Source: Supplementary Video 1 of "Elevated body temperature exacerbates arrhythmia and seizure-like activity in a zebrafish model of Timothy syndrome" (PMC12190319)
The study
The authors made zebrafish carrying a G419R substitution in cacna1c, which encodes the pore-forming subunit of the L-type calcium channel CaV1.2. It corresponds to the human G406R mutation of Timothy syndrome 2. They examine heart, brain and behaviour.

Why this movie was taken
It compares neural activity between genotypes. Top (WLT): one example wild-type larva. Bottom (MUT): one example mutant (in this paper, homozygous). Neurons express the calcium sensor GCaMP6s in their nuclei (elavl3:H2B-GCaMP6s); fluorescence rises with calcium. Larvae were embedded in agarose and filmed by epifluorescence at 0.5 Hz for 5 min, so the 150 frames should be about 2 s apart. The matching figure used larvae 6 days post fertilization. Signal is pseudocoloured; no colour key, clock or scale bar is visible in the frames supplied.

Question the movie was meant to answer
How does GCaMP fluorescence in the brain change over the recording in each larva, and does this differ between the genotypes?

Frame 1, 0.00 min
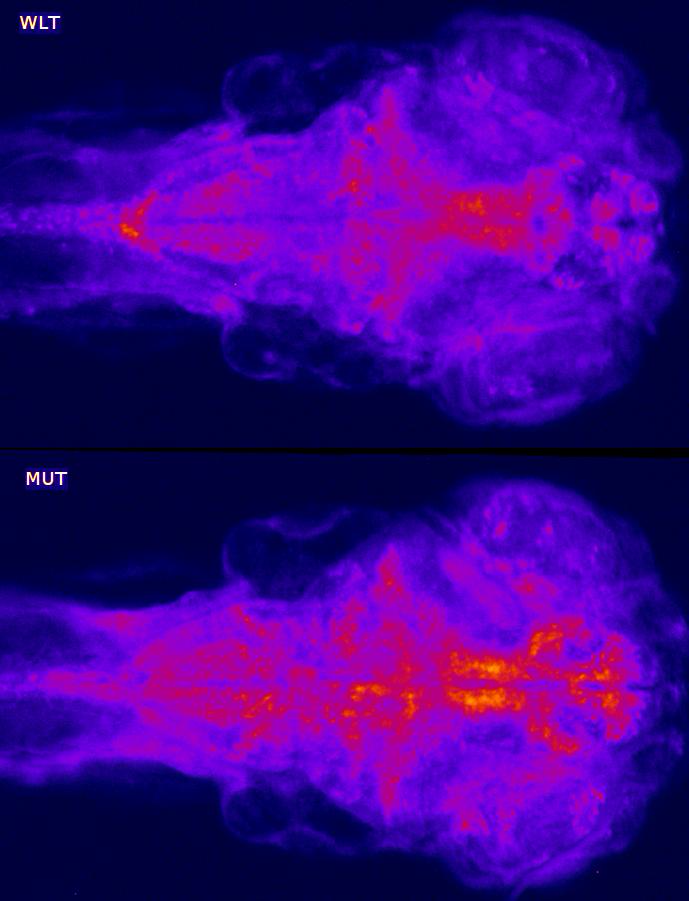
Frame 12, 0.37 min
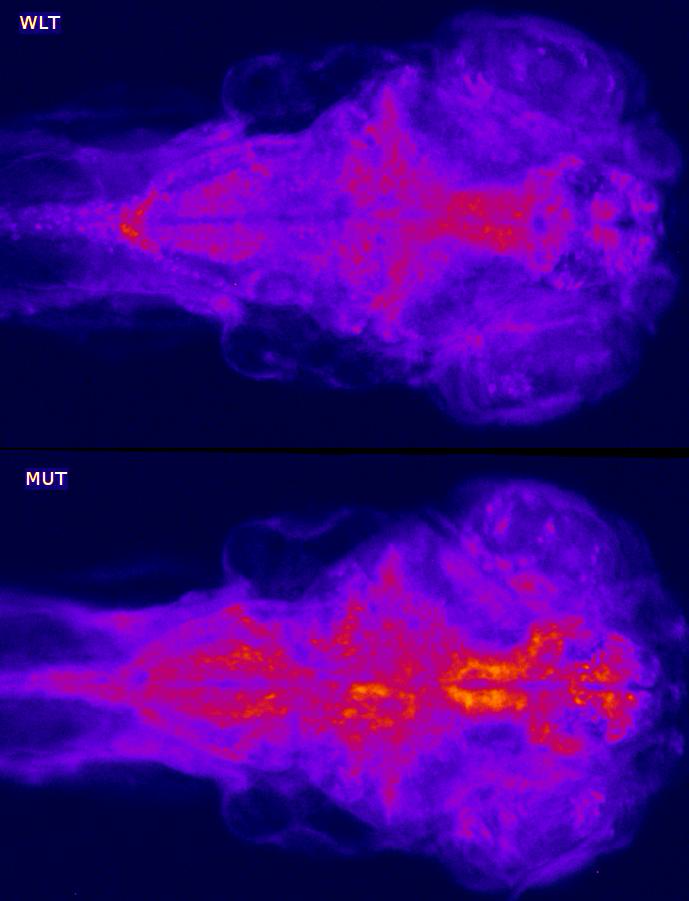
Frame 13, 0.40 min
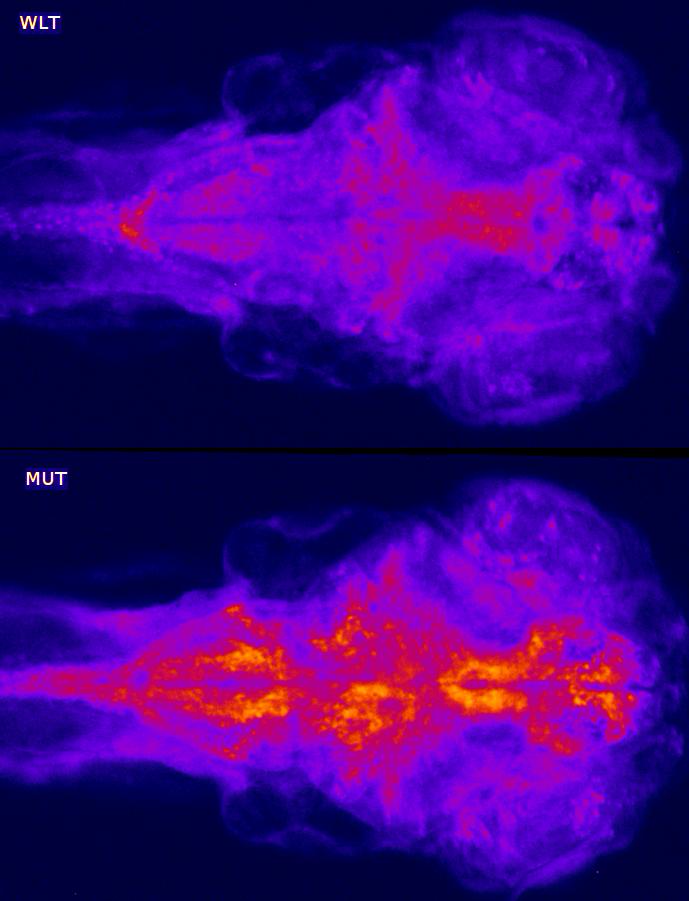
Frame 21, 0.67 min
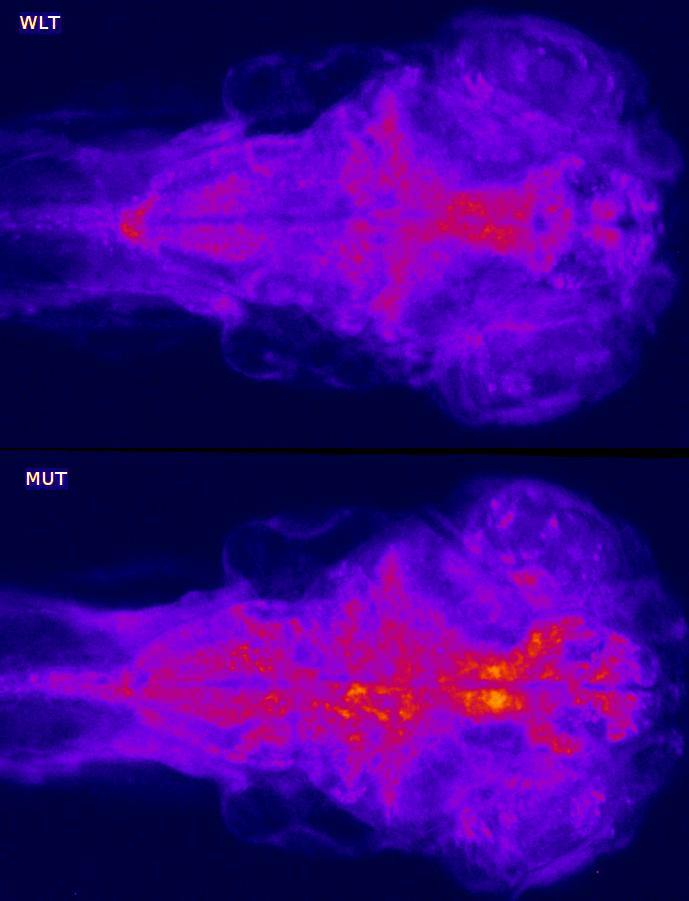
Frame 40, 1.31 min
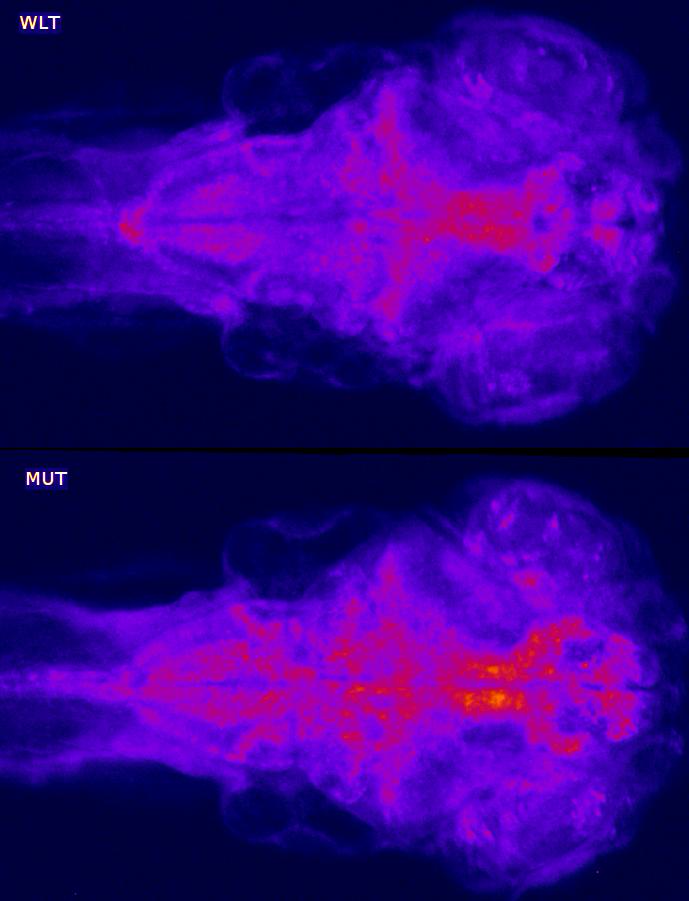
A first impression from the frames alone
One side of the mutant's cerebellar-region pair dominates for about the first minute, and the balance later moves to the other side. Seen: from 0.00 to about 0.97 min the off-midline patch on one side outshines its partner before, during and after the 0.37-0.40 min burst. By 1.54 min both sides contribute, and around 4.40-4.56 min the brighter small groups lie on the opposite side. Established: anterior hindbrain populations in larval zebrafish alternate left and right over roughly 20 s per cycle and bias gaze and turning (already cited in the notes). Inference: if these neurons belong to that circuit, the mutant may hold one side active unusually long, which longer-lasting calcium entry or altered mutual inhibition could produce. The wild type's lopsided events here fade within seconds. Tilt or uneven focus alone would give a fixed bias, not one that changes side.

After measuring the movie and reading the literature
Hindbrain side-switching seen in mutant and wild type
In the one mutant fish, one side of a paired hindbrain region stays more active for about the first 50 seconds and the other side then takes over relative to its own baseline, but the one wild-type fish also switches sides in the matching place, so this movie cannot show that the mutation is responsible.

What cannot be tested comes first. The movie holds one mutant and one wild-type larva, with no atlas registration, eye or tail record, or calcium-insensitive channel, and the other movies show hearts. Any effect of genotype on this circuit is untested.

The early imbalance in the one mutant is real. The lower patch behind the midbrain-hindbrain boundary exceeds its mirror partner by about 0.22 dF/F in frames 1-11, against noise of 0.008. It begins before the brain-wide burst, peaks with it and lasts 50-58 s in 6 of 7 correction variants. Drift and saturation do not explain it.

The later switch is weaker and earlier than described. The upper side leads from about 1.4 min, relative to its own baseline or nearby tissue. In raw brightness it hardly ever leads, and one baseline nearly abolishes the reversal. The spots near 4.4 min are one small event.

The wild type also switches: lower-favoured early, upper-favoured in sharp events at 2.4 and 3.4 min. After local normalisation the two sides are anticorrelated in 2 of 2 larvae, beyond time-shifted controls, and a one-sided seed shows a negative mirror patch. This resembles the known turning circuit, which in normal fish alternates with a period near 20 s or tens of seconds and varies with temperature and animal.

Evidence against that identity matters most for the mutant. Without normalisation its two sides rise and fall together (r = +0.57), and other mutant windows are also anticorrelated after normalisation. I put circuit identity at 80% for the wild type and 60% for the mutant.

Is the mutant dwell longer? The answer depends on the correction. Longest runs are longer in the mutant in 4 of 7 variants, including 3 of 3 with local correction, and this holds when the first minute is dropped. With a median split it is 3 of 7, or 2 of 7 without the first minute. Correlation times converge after frame 40, 12 and 8 s, but that cannot see a constantly held side. Both larvae start on the same image side, so a response to uneven imaging light stays open.

The source paper plots only peak change and averaged maps; no supplementary figure legend describes calcium imaging. What is left as new is a possible instance of known alternation in one mutant larva. Left-right dwell times in the authors' 9, 20 and 11 recordings, with the first minute discarded, would decide it.

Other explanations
1. CaV1.2 gain of function lengthens one-sided states. FOR: 3 of 3 locally corrected variants give longer longest runs in the mutant (150, 162, 62 s) than in the wild type (30, 34, 38 s), and 3 of 3 still do after the first minute is dropped (72, 42, 60 against 28, 34, 34 s); whole-movie correlation time 32 against 12 s. AGAINST: over all variants the mutant is longer in only 4 of 7, whole or trimmed, and with a median split in 3 of 7 (whole) and 2 of 7 (trimmed); correlation time after frame 40 is 12 against 8 s, although that measure removes a constant bias and cannot see a state held throughout. n = 1 per genotype. About 15%.

2. Light onset or uneven illumination at the start. FOR: 2 of 2 larvae favour the same image side early, fluorescence falls over the first minutes, and one-eye light drives the same-side circuit in 10 of 11 published fish. AGAINST: same-side agreement has a 50% chance; light geometry is unknown. About 25% as a contributor, compatible with the main reading.

3. Bleaching, tilt or focus. FOR: dwell times change severalfold with correction, and the wild-type tectum has a decaying lower-side excess (+0.057 to 0). AGAINST, for the early mutant excess: it survives 7 of 7 variants. Under 5% for that part; about 35% for the later reversal and its length.

4. A lateralised attempted turn or seizure-like focus. FOR: the excess peaks with the brain-wide burst, and other mutant regions are also lopsided. AGAINST: it is present in frames 1-11, before the burst. About 10%.

5. Slow sensor decay alone: burst half-decay is 6 s in the mutant and 2-6 s in the wild type, too short. Under 5%.

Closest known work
Nearest: PMC5608914 (Wolf 2017, passages opened): antiphasic hindbrain oscillator, period 19.9 +/- 4.8 s in 8 fish with eyes fixed, responsive to one-eye light. Same: side-alternating anterior hindbrain activity. Differs: normal fish, light-sheet imaging; the mutant's opening episode is about 50 s.

PMC4841782 (Dunn 2016, passages opened): ARTR medial and lateral clusters in rhombomeres 2-3 tied to turn direction.

PMC10171858 (passages opened): ARTR persistence depends on temperature and varies between animals.

PMC12803470 (passages opened): alternation with a period of the order of tens of seconds; neuronal states last longer than behavioural ones.

PMC13724642 (journal version of this study, passages opened): larger prepontine activity, no side analysis found.

Left as new: a possible instance of this alternation in one cacna1c G419R mutant larva. No paper on L-type channels and this circuit was found.

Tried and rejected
Corrected from my first draft: early dwell is 50-58 s in 6 of 7 variants (I had written 7 of 8); wild-type one-sidedness of about 130 s holds in 3 of 7 variants only; similar correlation times after frame 40 do not exclude a held state. Rejected: raw left-right brightness as a test of switching (fixed side differences); a lower-minus-upper seed (circular; replaced by a one-sided seed); tectum alone as bleach reference (itself lopsided in the wild type); dwell length as a genotype contrast (sign of the contrast depends on the correction); a switch at 4.4-4.6 min (the change is at about 0.9-1.4 min).

